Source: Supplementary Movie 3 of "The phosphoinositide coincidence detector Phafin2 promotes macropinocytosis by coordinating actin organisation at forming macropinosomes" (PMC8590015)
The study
The authors film living cultured human cells, mainly hTERT-RPE1 retinal pigment epithelial cells, to study Phafin2 during macropinocytosis, in which membrane ruffles close into large fluid-filled vesicles (macropinosomes). Phafin2 has two lipid-binding domains, PH and FYVE.

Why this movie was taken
It is part of a mutational analysis of the two domains. One cell carries both wild-type Phafin2 (green) and Phafin2 R53C (red), whose point mutation is designed to abolish lipid binding by the PH domain; the FYVE domain is left intact. Where both overlap, the merge looks yellow. The cells are probably RPE1 stimulated with HGF to increase macropinocytosis, the general procedure in the paper, but this is not stated for this movie. Left: merge. Right: part of the same field at the same magnification, green channel above, red below. Deconvolved live fluorescence images, one every 5 s; the printed clock runs from 0 to 245 s. No scale bar is visible.

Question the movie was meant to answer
Do wild-type Phafin2 and the PH-domain mutant localise alike on a macropinosome over time, and if not, when and where do they differ?

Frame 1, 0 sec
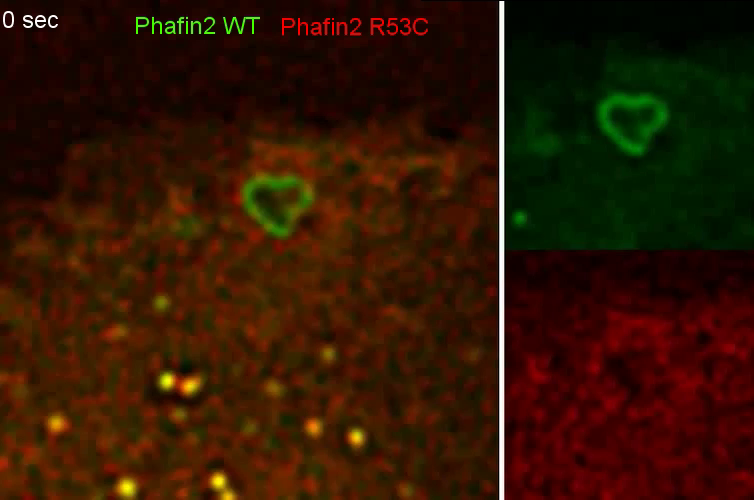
Near its edge, this cell has a young macropinosome that already carries wild-type Phafin2 but no detectable R53C. Macropinosomes form when actin-driven ruffles fold over and seal, trapping fluid. The new vesicle must then get through the cortical actin, move inward and mature as kinases and phosphatases rewrite the phosphoinositides on its membrane. In other work Phafin2 recognises nascent macropinosomes by coincidence: its FYVE domain reads PI3P while its PH domain reads PI4P (PMC10178739). Because R53C should disable only the PH contact, comparing the two proteins on one vesicle asks which recruitment steps need both contacts and which the FYVE domain can support alone.

Wild-type Phafin2 outlines a large, indented vesicle just behind the margin, whereas R53C stays at the cytoplasmic level there, with no rim of its own. The buckled outline and peripheral position suggest a recently internalised vesicle, perhaps squeezed by surrounding actin. Sealing was not filmed, but Phafin2 is known to reach nascent macropinosomes directly after scission (PMC8325962). Deeper in the cell, small puncta hold both proteins in varying proportions; they are probably PI3P-positive endosomes. The mutant is therefore expressed and can reach membranes, so its absence from the young macropinosome looks selective: whatever PI3P is there is not enough for the FYVE domain without PH help.

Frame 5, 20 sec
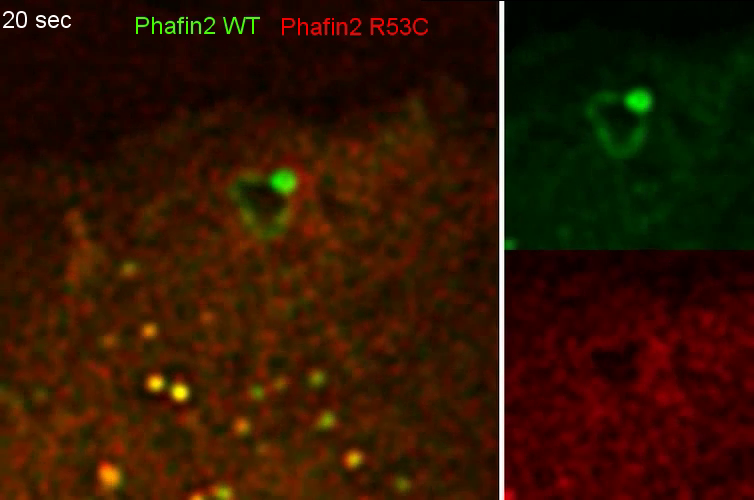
Wild-type Phafin2 is gathering at one spot on the young macropinosome while the rest of the membrane thins. The even coat of the first seconds thickens along the margin-facing side by 10 s, collects at one corner by 15 s, and is a compact bright cap by 20 s, with a weaker rim still tracing the rest. The total wild-type signal on the vesicle barely changes over these 20 s, and so does the cytoplasm, while about half the signal comes to lie in the cap. The coat is therefore mainly being redistributed at this stage, not released.

R53C forms neither rim nor cap; the vesicle is simply a gap in its cytoplasmic signal. The concentration therefore needs a working PH domain. It probably needs the FYVE domain as well, because a FYVE mutant binds neither nascent nor early macropinosomes (PMC10178739), so R53C's absence need not mean that PI3P is absent. Phafin2 may be following a shrinking lipid domain, or the membrane may be folding up at that corner, perhaps under actin pressure, as the outline goes from indented to triangular. Fusion of a small vesicle is less likely, because the cap grows out of the existing rim.

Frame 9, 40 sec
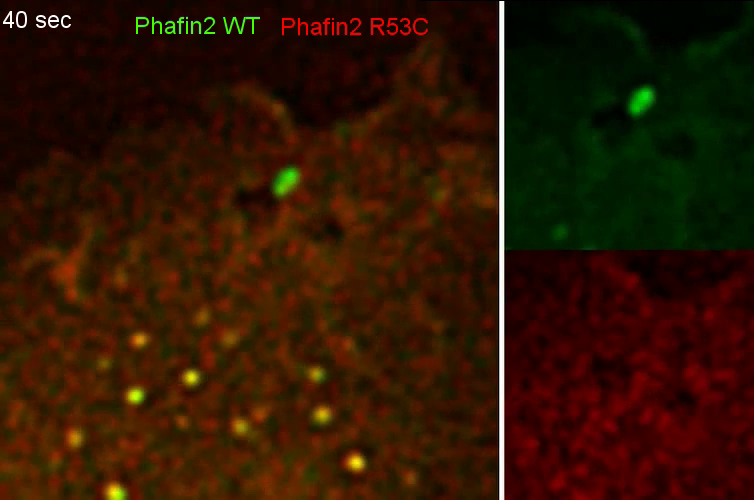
The young macropinosome has now lost nearly all its wild-type Phafin2 coat except at the corner cap. The rim is broken and faint at 25 s and merges with the cytoplasmic level by about 30 s, while the cap persists and elongates by 40 s. The vesicle's wild-type total falls by more than half between 20 and 30 s, and the cap does not brighten to match, so this protein has left for the cytoplasm instead of joining the cap. The PH-binding lipid is probably being depleted over most of the membrane. The vesicle itself remains, as its fluid excludes both proteins, but that gap flattens toward a slit beside the cap. The cap may be a retained lipid domain or folded membrane under actin pressure; a closely attached separate compartment also remains possible.

R53C is still absent from both cap and rim, yet stays on deeper endosomes, so the FYVE domain alone cannot yet hold it here. Meanwhile the margin folds into ruffles around an indentation, and a second, uncoated gap nearby could be another fluid-filled vesicle.

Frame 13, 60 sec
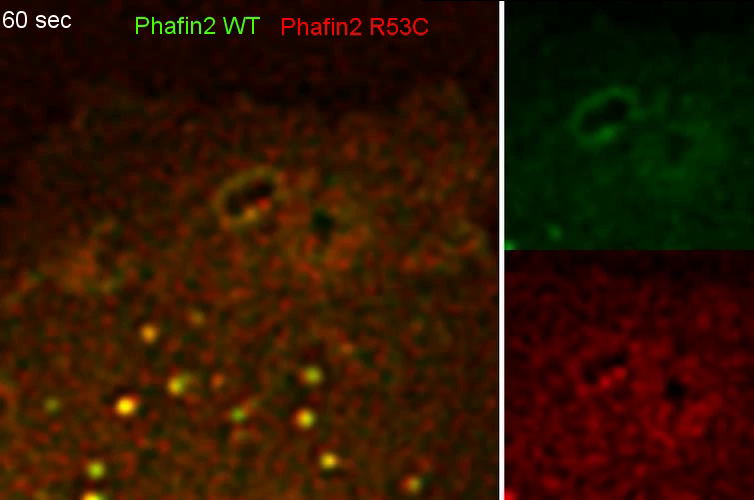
The macropinosome has ended its first Phafin2 phase and seems to be starting a second. The wild-type cap is still compact at 45 s but is down to a faint corner remnant by 50 s, while the squeezed vesicle reopens into an oval. A thin wild-type rim is already reappearing at 45 to 50 s and is nearly continuous by 60 s, far weaker than the cap. The cap vanishes within 5 s, and the vesicle's total wild-type signal drops with it, so most of that protein left the membrane or the focal plane; at most a minor part could have spread into the rim. The first phase has thus lasted at least about 45 s here, close to the roughly 40 s reported (PMC10178739).

R53C shows its first hints of recruitment as patches on the interior-facing side: one at 45 s that is gone at 50 s, then patches at 55 and 60 s that stand out above the cytoplasmic speckle. The mutant's rim as a whole is not yet above the cytoplasm. If it strengthens, PI3P is probably accumulating enough for the FYVE domain to hold both proteins. The re-expansion suggests that surrounding pressure, perhaps from actin, has eased. The nearby ruffles have flattened too, and the neighbouring gap still lacks a clear coat.

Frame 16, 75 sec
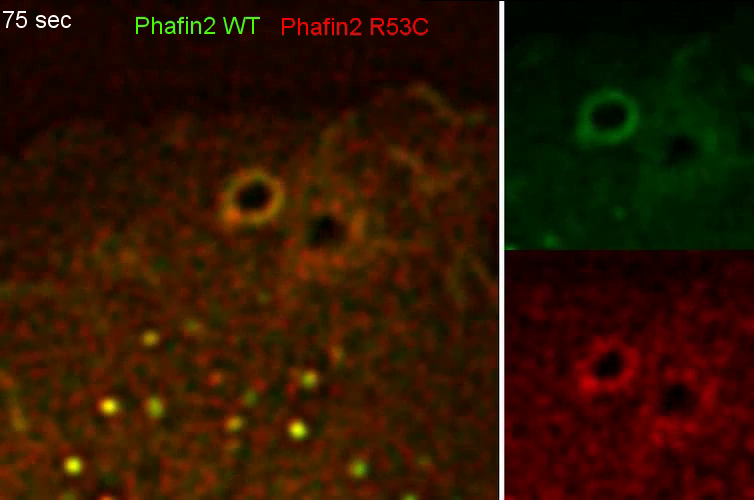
The macropinosome is now in its second Phafin2 phase, and this time the membrane recruits the PH mutant too. The wild-type rim is continuous at 65 s and strengthens through 75 s. R53C is still patchy at 65 s, forms a partial rim by 70 s, brightest at one interior-facing corner, and nearly encircles the vesicle by 75 s. That confirms the earlier hint: PH-lipid binding is dispensable here, and the intact FYVE domain probably holds both proteins on accumulating PI3P. The apparent R53C lag may only reflect its noisier signal, although dimerisation with wild-type Phafin2 could also help bring it in.

The vesicle rounds up from an oval to nearly a circle, as expected if outside pressure has eased. The bright corner persists from 70 to 75 s, and could be a small attached endosome or a membrane fold. The neighbouring gap enlarges, but both proteins form only a diffuse halo around it, perhaps thicker cytoplasm, with no sharp coat. Thin ruffles at the margin contain both proteins, so they show no clear PH-dependent enrichment.

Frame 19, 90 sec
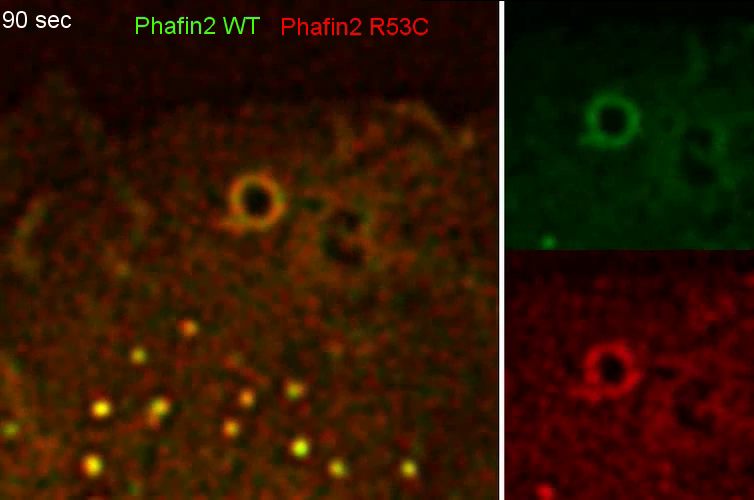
The macropinosome is settling into its second phase, with its membrane now holding wild-type Phafin2 and R53C together. The wild-type rim stays continuous, while the R53C rim, still uneven at 80 and 85 s, is nearly complete and clearer against the cytoplasm by 90 s. That strengthens the case for FYVE-supported binding, probably to PI3P spread over the whole vesicle. The vesicle is close to circular and hardly moves, so it seems to be free of squeezing but not yet travelling inward.

The bright interior-facing corner has become a short tail carrying both proteins at 85 and 90 s. It may be a membrane tubule, a remaining fold or a small endosome touching the vesicle; neither fission nor fusion is visible. The neighbouring gap breaks into irregular pockets without a sharp coat, more like changing space between ruffles than a stable macropinosome. Endosomes deeper in the cell keep both proteins; their shifting proportions between frames may partly reflect movement between channel exposures.

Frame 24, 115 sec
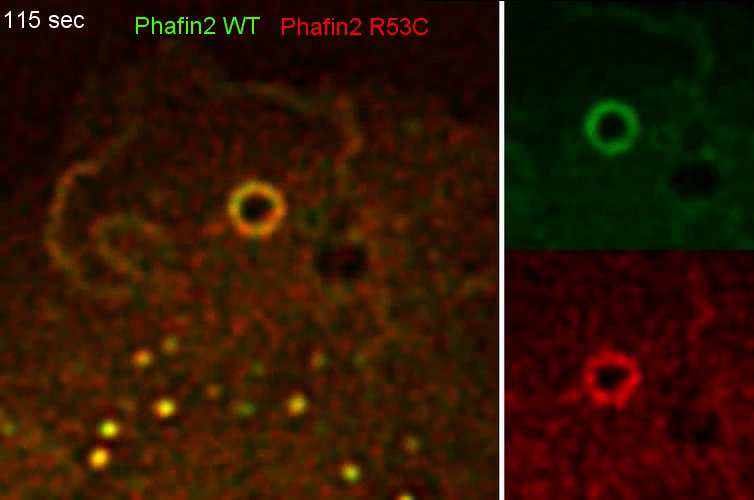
The macropinosome is consolidating its second phase: wild-type Phafin2 and R53C both build up around a nearly circular vesicle, each rim gaining about 40 to 50% between 90 and 115 s. Parallel growth of the two supports FYVE retention on accumulating PI3P, although help from the wild-type protein could still contribute. The vesicle drifts inward by only a fraction of its diameter.

Its interior-facing tail shortens to a nub by 95 to 100 s and is gone by 110 s. Membrane slack probably smoothed into the vesicle, or a small attached endosome was absorbed; no detached fragment can be followed.

The neighbouring pockets resolve into a smooth oval by 110 s, so my earlier reading of changing space between ruffles now looks less secure. A wild-type patch lies on the oval's margin-facing side at 95 to 100 s, between it and a smaller pocket, then fades by 105 to 110 s; no Phafin2 rim follows. This may be a fluid-filled vesicle with a transient fold beside it. Nearby ruffles sweep into nested arcs, and one curls into a hook, perhaps an early cup, without visible closure. Both proteins mark them faintly.

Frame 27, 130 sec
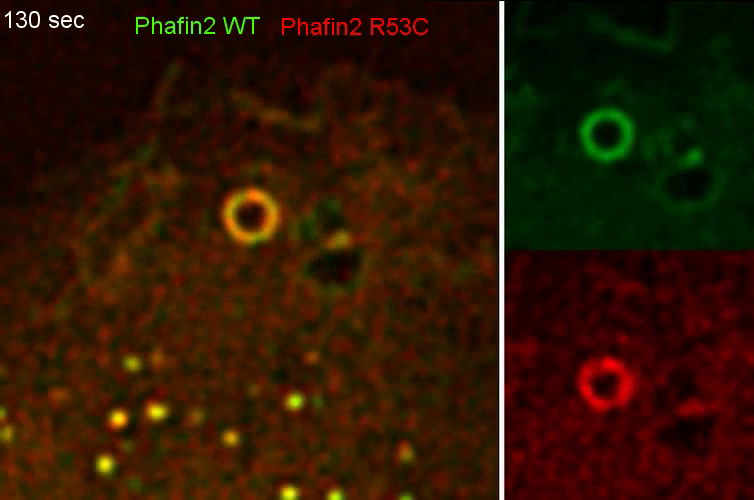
The macropinosome keeps maturing in its second phase, while the neighbouring compartment may be starting Phafin2 recruitment of its own. The first vesicle stays round and drifts inward slightly. Wild-type Phafin2 and R53C both continue to rise on its membrane and their balance hardly changes, as expected if the same FYVE-supported binding to PI3P holds both and the PH domain adds little here.

Beside it, wild-type Phafin2 gathers again from 120 s at the margin-facing edge of the uncoated oval and becomes a distinct patch by 125 to 130 s. R53C forms a streak at the same place, well above its noise, so the patch is not selective for the wild type. Cytoplasm, ruffle membrane or a small endosome pressed between this gap and smaller ones above it would explain a patch with both proteins better than PH-dependent recruitment does. A very faint wild-type rim is also emerging around the rest of the oval, whose outline turns angular, and here R53C forms no rim. That part could be a second young macropinosome under actin pressure.

The hooked ruffle curls into a nearly closed loop at 120 s, then fades without leaving a coated vesicle, so that possible cup probably collapsed or moved out of focus.

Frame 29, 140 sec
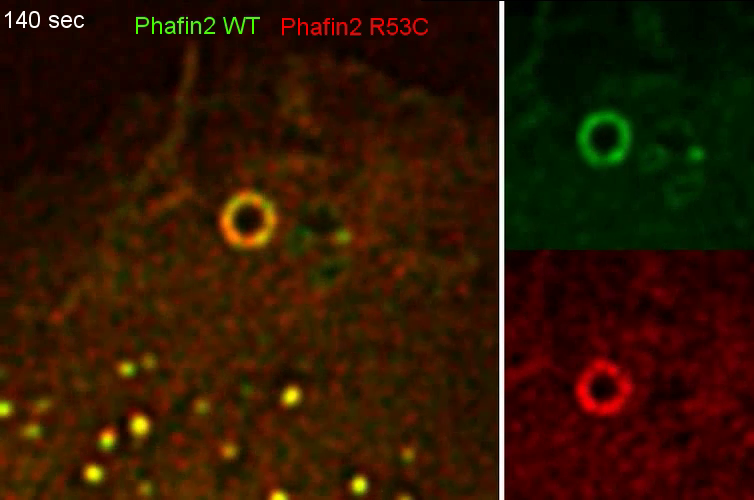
The neighbouring compartment now looks more like a young macropinosome being squeezed during the PH-dependent phase. By 135 s wild-type Phafin2 outlines the angular oval faintly but more clearly, and by 140 s the oval has shrunk to a small, buckled remnant. A small wild-type ring also appears between it and the first macropinosome. R53C forms no rim on either, repeating the selectivity of the first vesicle's early phase, although R53C noise could hide weak binding. The shrinkage may reflect actin pressure or tilting out of focus; fluid loss is also possible.

The wild-type patch stretches into a streak at 135 s, then becomes a compact spot at 140 s. As the oval shrinks away, the spot is left beside the gap nearer the margin, so it may be a membrane junction or separate compartment rather than the oval's own cap.

The first macropinosome stays round and retains both proteins, so old and new vesicles in the same cytoplasm differ in R53C binding, probably because their lipids differ.

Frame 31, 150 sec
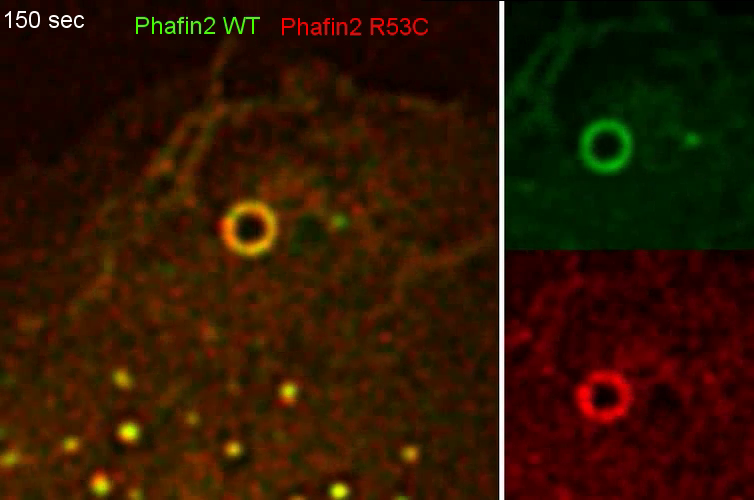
The first macropinosome holds steady in its second phase, while the neighbouring compartments give only a weak, short-lived Phafin2 response. The older vesicle stays round, drifts inward slightly and keeps both proteins around its membrane, so whatever retains R53C, probably PI3P, is not yet being used up.

Beside it, the buckled wild-type outline of the oval fades to a trace at 145 s and is lost by 150 s, and the small ring can no longer be followed separately. The oval therefore never gained R53C: it may have collapsed, emptied or tilted out of focus, and its brief, deformed, wild-type-only state is as far as the comparison with the first vesicle goes. The one rounded gap that remains is the smaller pocket that lay on the oval's margin-facing side, with at most a faint wild-type rim and no R53C rim. The wild-type spot persists at its edge, dimmer at 145 s and partly recovered at 150 s, with no spread onto the gap.

At the margin, a ruffle splits into two roughly parallel folds and arcs along the edge, carrying both proteins faintly; no cup closes.

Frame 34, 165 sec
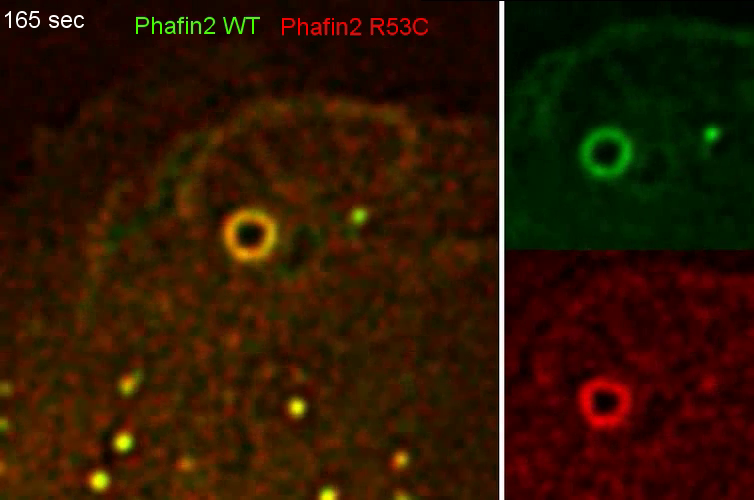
The first macropinosome stays in its second phase, and the compact spot beside it now looks like a compartment of its own. The older vesicle remains round, keeps wild-type Phafin2 and R53C all around its membrane and drifts a little further inward, so its FYVE-supported binding, probably to PI3P, is holding.

The spot moves away from the neighbouring gap and brightens with wild-type Phafin2. That independent movement argues against my earlier idea of a membrane junction; it is more likely a small vesicle or endosome. R53C lies at the same place from 155 s, clearest at 160 s, but the mutant has flickered near its noise level around this spot before, so no steady gain of PI3P can be read from it. A shift in focus could also explain the brightening.

The gap persists and moves slightly inward with a faint, broken wild-type rim, clearest as a crescent at 155 s, and no detectable R53C rim, which favours a weakly coated vesicle over a passing pocket.

At the margin, the paired folds give way to one broad arc that bends inward at both ends. It could be an early cup, but it is not seen to close.

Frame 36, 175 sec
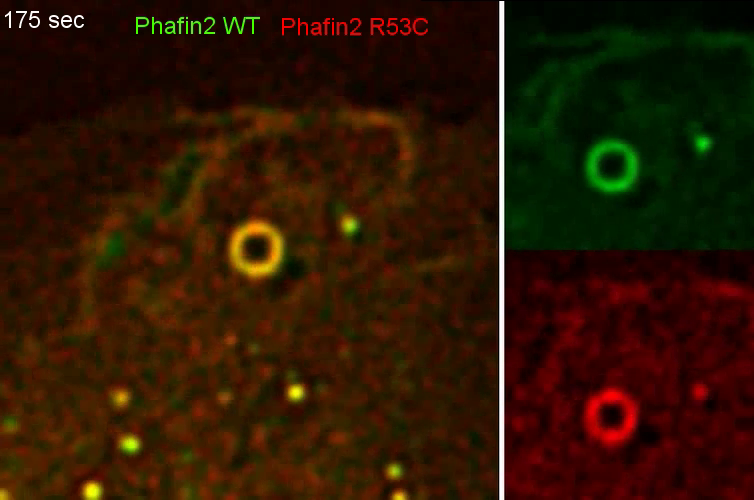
The first macropinosome is deepening its second phase: R53C now forms a bright, nearly even ring that overlaps wild-type Phafin2 around a still-round vesicle. It moves further inward, faster than before, most of the step falling in the last 5 s. Sustained mutant binding fits a membrane rich in PI3P, with the PH domain adding little to retention.

The small compartment beside it shows a distinct R53C spot at 175 s, brighter than at 160 to 170 s, while its wild-type signal stays strong and nearly constant. It also moves toward the macropinosome without touching it. A focus change alone should brighten both proteins, so some gain of PI3P is possible, but R53C here has fluctuated from frame to frame and one bright frame is weak evidence.

The neighbouring gap shrinks to an uncoated pocket against the macropinosome and loses its faint wild-type rim, so my preference for a weakly coated vesicle is now less secure. The broad arc flattens against the margin without closing. Among the folds beside it, a wild-type-rich patch brightens while R53C stays at the cytoplasmic level; it could be early PH-dependent recruitment or ruffle movement between exposures.

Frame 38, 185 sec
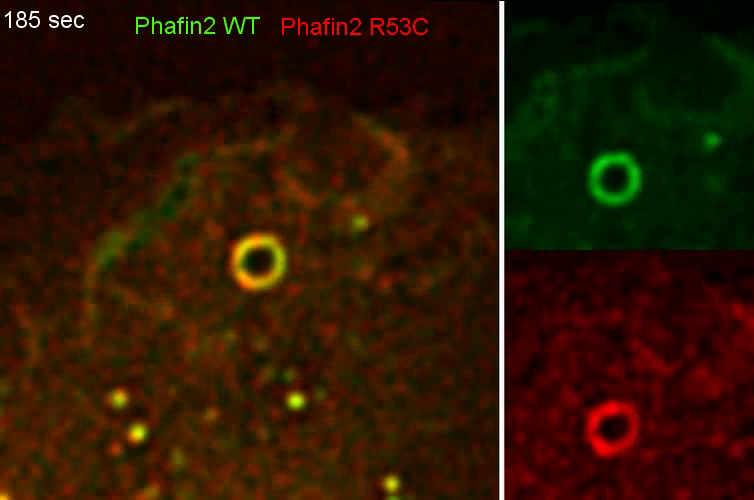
The first macropinosome stays in its second phase while continuing inward, with wild-type Phafin2 and R53C still all around its circular membrane. R53C looks less even by 185 s, stronger on one side, but the vesicle moves between exposures and the signal is noisy, so this is not good evidence that PI3P is being lost.

The small compartment still carries R53C at 180 s, then dims in both proteins by 185 s, with the mutant falling close to the noise, and shifts away from the macropinosome. Joint dimming suggests it is leaving focus, which weakens the idea of PI3P gain and of an approach to the vesicle. The uncoated pocket is gone by 180 s, without a coat.

At the margin, the arc gives way to curved folds around a rounded area, perhaps an open cup, with both proteins faint and no closure seen. The wild-type-rich patch spreads along narrow flanking folds, while R53C there stays at the level of the surrounding cytoplasm. Ordinary ruffles here carry both proteins, so the difference is not simply thicker cytoplasm, and its persistence makes exposure offset less likely. PH-dependent recruitment is now the better reading, although sealing is not seen.

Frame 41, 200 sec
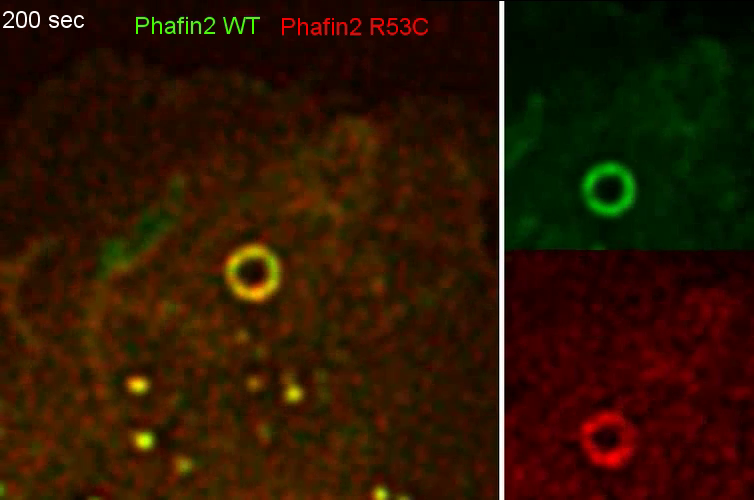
The first macropinosome remains in its second Phafin2 phase, creeping inward with wild-type Phafin2 and R53C still around a circular membrane. R53C looks fuller again at 195 s and patchier at 200 s, so the unevenness noted at 185 s is fluctuation rather than progressive loss. Its FYVE-supported binding, probably to PI3P, has not been switched off. Endosomes carrying both proteins lie ahead of the vesicle, but none visibly docks or fuses.

The small compartment dims in wild-type signal, shows an R53C spot once more at 195 s, then is lost by 200 s. It probably left focus, so its lipid history stays unresolved.

At the margin, the folds of the possible cup collapse into a diffuse patch without leaving a coated vesicle, while a thin, smooth-edged sheet appears beyond the old ruffle line, probably protruding lamella. The wild-type-rich region resolves into a narrow, elongated outline: two wild-type-lined sides around a dimmer centre, ending in a bright knob, with no R53C above the cytoplasm. This could be a flattened young macropinosome or a narrow cup seen side-on, binding Phafin2 in the PH-dependent way, although sealing cannot be judged.

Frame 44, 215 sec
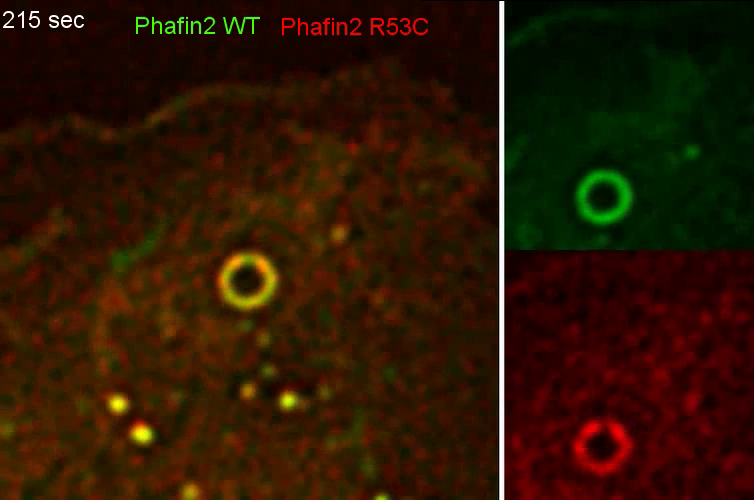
The first macropinosome holds its mature, second-phase identity, with wild-type Phafin2 and R53C still all around a circular membrane as it drifts slightly further inward. The sides richer in R53C change from frame to frame, so they are more likely noise or movement between exposures than lasting lipid domains. Continued mutant retention suggests that PI3P is still present.

Several faint puncta carrying wild-type Phafin2 and variable R53C now lie between the vesicle and the deeper endosomes, one close to its interior-facing side by 215 s. They are probably small endosomes that could eventually exchange membrane with it, but no fusion or budding is seen. Another spot with both proteins appears on the margin-facing flank by 215 s; it could be the lost compartment back in focus, or a different endosome.

The narrow wild-type outline near the margin is still two-sided at 205 s, then flattens into a single curved streak by 210 to 215 s, again without R53C. It may be a squeezed compartment emptying or turning edge-on, or a fold closing up. Deeper in the cell a second faint wild-type streak begins to show, also without R53C. At the margin, a long, wavy ruffle rises by 210 s and lengthens along the edge, marked faintly by both proteins, with no cup closing.

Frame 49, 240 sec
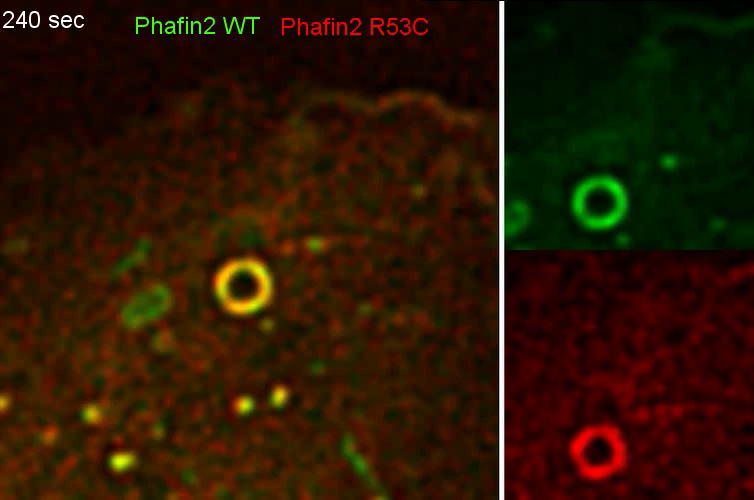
A second vesicle has probably entered the PH-dependent first phase while the first macropinosome stays in its second. Wild-type Phafin2 appears abruptly as a diffuse patch at 235 s, then outlines a squashed oval by 240 s, with R53C no higher there than in the cytoplasm. The shape fits a young macropinosome under actin pressure, although an older vesicle could have moved into focus. Its neighbour keeps both proteins on a round membrane, with R53C bright at 235 to 240 s, so the mutant is available and the new vesicle's lipids probably differ: enough for PH and FYVE binding together, too little PI3P for FYVE alone.

The oval emerges beside the curved wild-type streak, which persists and sharpens; whether the streak gave rise to the vesicle was not seen. A small, faint wild-type compartment already lay on the oval's other side, with some R53C at 225 to 230 s.

Deeper in the cell, the other wild-type streak lengthens, forked at one end from 220 to 235 s, and carries no R53C. It may be a tubule or a flattened compartment seen edge-on. Endosomes shift around the first macropinosome without visible fusion. The long ruffle subsides by 230 s and another rises further along the margin, without closing.

